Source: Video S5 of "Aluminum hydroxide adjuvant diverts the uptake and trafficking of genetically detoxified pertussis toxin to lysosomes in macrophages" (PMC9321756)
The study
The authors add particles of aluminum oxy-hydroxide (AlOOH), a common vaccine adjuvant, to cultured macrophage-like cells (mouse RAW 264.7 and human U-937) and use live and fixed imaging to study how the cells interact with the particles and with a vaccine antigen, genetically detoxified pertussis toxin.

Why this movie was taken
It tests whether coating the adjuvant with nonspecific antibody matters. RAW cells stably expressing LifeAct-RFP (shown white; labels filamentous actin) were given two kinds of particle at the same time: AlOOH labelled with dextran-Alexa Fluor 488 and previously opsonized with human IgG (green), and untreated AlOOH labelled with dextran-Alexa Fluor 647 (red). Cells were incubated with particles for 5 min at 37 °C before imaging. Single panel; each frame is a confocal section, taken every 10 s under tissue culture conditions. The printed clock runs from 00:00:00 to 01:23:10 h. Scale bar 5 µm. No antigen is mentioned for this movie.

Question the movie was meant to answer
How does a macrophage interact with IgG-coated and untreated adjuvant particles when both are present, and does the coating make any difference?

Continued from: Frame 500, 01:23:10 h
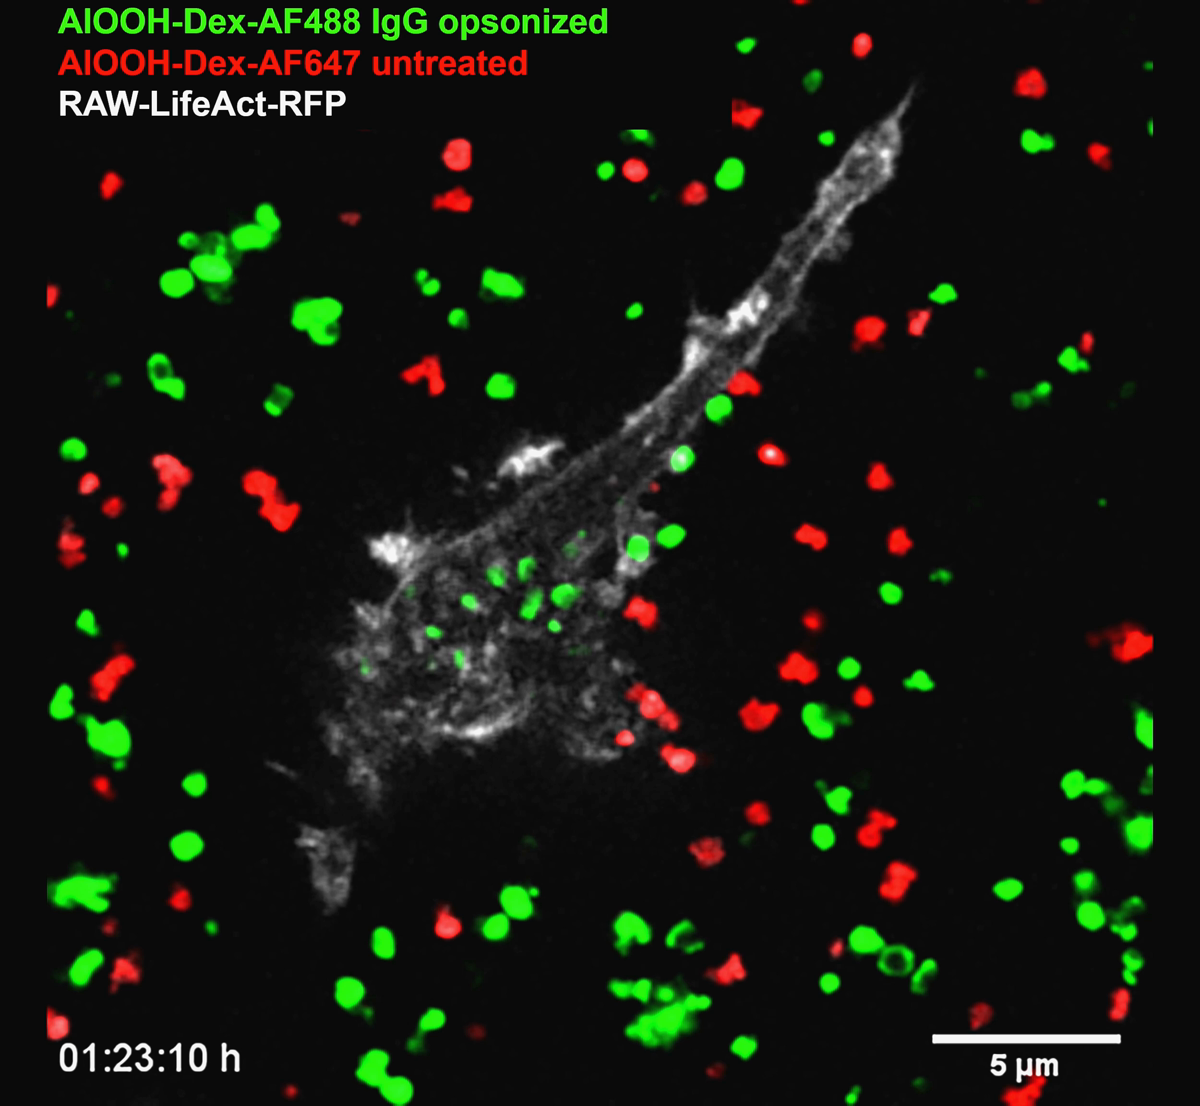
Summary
The macrophage searches with a protrusive front that moves around its body, probably through local branched actin assembly, while actomyosin contraction probably withdraws other edges. Its long process persists from 00:00 to 1:23:10, and ruffles and spikes along it also touch particles. The cell meets both particle types, but actin contact is often brief and unproductive.

The first uptake-like sequence involves an untreated particle: the front overruns it at 2:40–3:10, a compact actin coat forms where it lies, and it reappears about 2 µm inside at 4:20, uncoated by 5:50. Its original site is empty when the cell edge withdraws past it at 16:40–17:20. IgG-coated particles, probably gripped through Fcγ receptors, are pulled toward the body (8:40–10:20) and rearranged on the process (28:30–31:40). On the flank, one aggregate is partly taken in (43:30–52:20). Late on, a particle is drawn inward, ringed by LifeAct-rich actin at 1:18:20, uncoated by 1:19:10 and deeper inside by 1:22:20. Opsonized signals more than 0.5 µm inside the outline rise from two at the start to about seven by 42:30, eleven by 1:04:10 and fourteen at 1:23:10. Untreated signals inside are few and mostly dim, while untreated particles gather at the border.

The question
The macrophage contacts, holds and apparently engulfs both particle types, so added IgG is not required for capture or for an actin coat. This agrees with another movie of the same study, in which a RAW cell rings adjuvant with no stated antibody coat in actin at about 13 min and already holds many particles. The coating appears to make uptake more frequent: at 1:23:10 about fourteen opsonized signals lie inside against about one untreated, although opsonized particles outnumber untreated ones in the field by less than two to one. The candidates for untreated uptake are the particle at 2:40–5:50, a dim internal signal at 19:00–27:00, and one overrun at 1:12:00 and still traceable inside at 1:20:30. Several opsonized contacts also failed, so IgG does not guarantee uptake. Limits are one cell, single sections, different dyes without a swap, and more opsonized particles nearby.

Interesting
1. Untreated adjuvant meets two fates. One particle was coated in actin and taken inward within about 3 min, while others were touched repeatedly and only held; a tiny one stayed on the border near the process base from about 27:00 to the end. In other work, solid particles trigger Syk signalling without a receptor, through membrane lipids and moesin (PMC6189171), so serum proteins or receptors need not explain the early uptake. Confidence is fairly high for the actin coat, moderate for closure. Volumetric imaging with an outside-only particle stain, with and without serum, scavenger-receptor blockade or moesin knockdown, would test this.

2. The macrophage may eat aggregates piecemeal. Opsonized pieces separated with actin between them at 48:20, and one lay inside without an actin coat by 52:20; a second particle had signal on both sides of dense actin at 1:15:30 before the smaller piece moved in. Partial eating attempts with target constriction are known for antibody-coated targets (PMC8585483). Forceful fragmentation could set the dose per phagosome. Confidence is moderate, since pieces could tilt through the plane. Fast three-dimensional imaging with myosin II or Arp2/3 inhibition would help.

3. The process contains a row of bright actin puncta at 42:30, absent at 1:04:10. These could be podosomes, suggesting temporary anchorage, or actin-coated vesicles. Confidence in the puncta is high, in their identity low. Vinculin and Tks5 imaging with TIRF, plus a membrane or fluid-phase marker, would distinguish them.

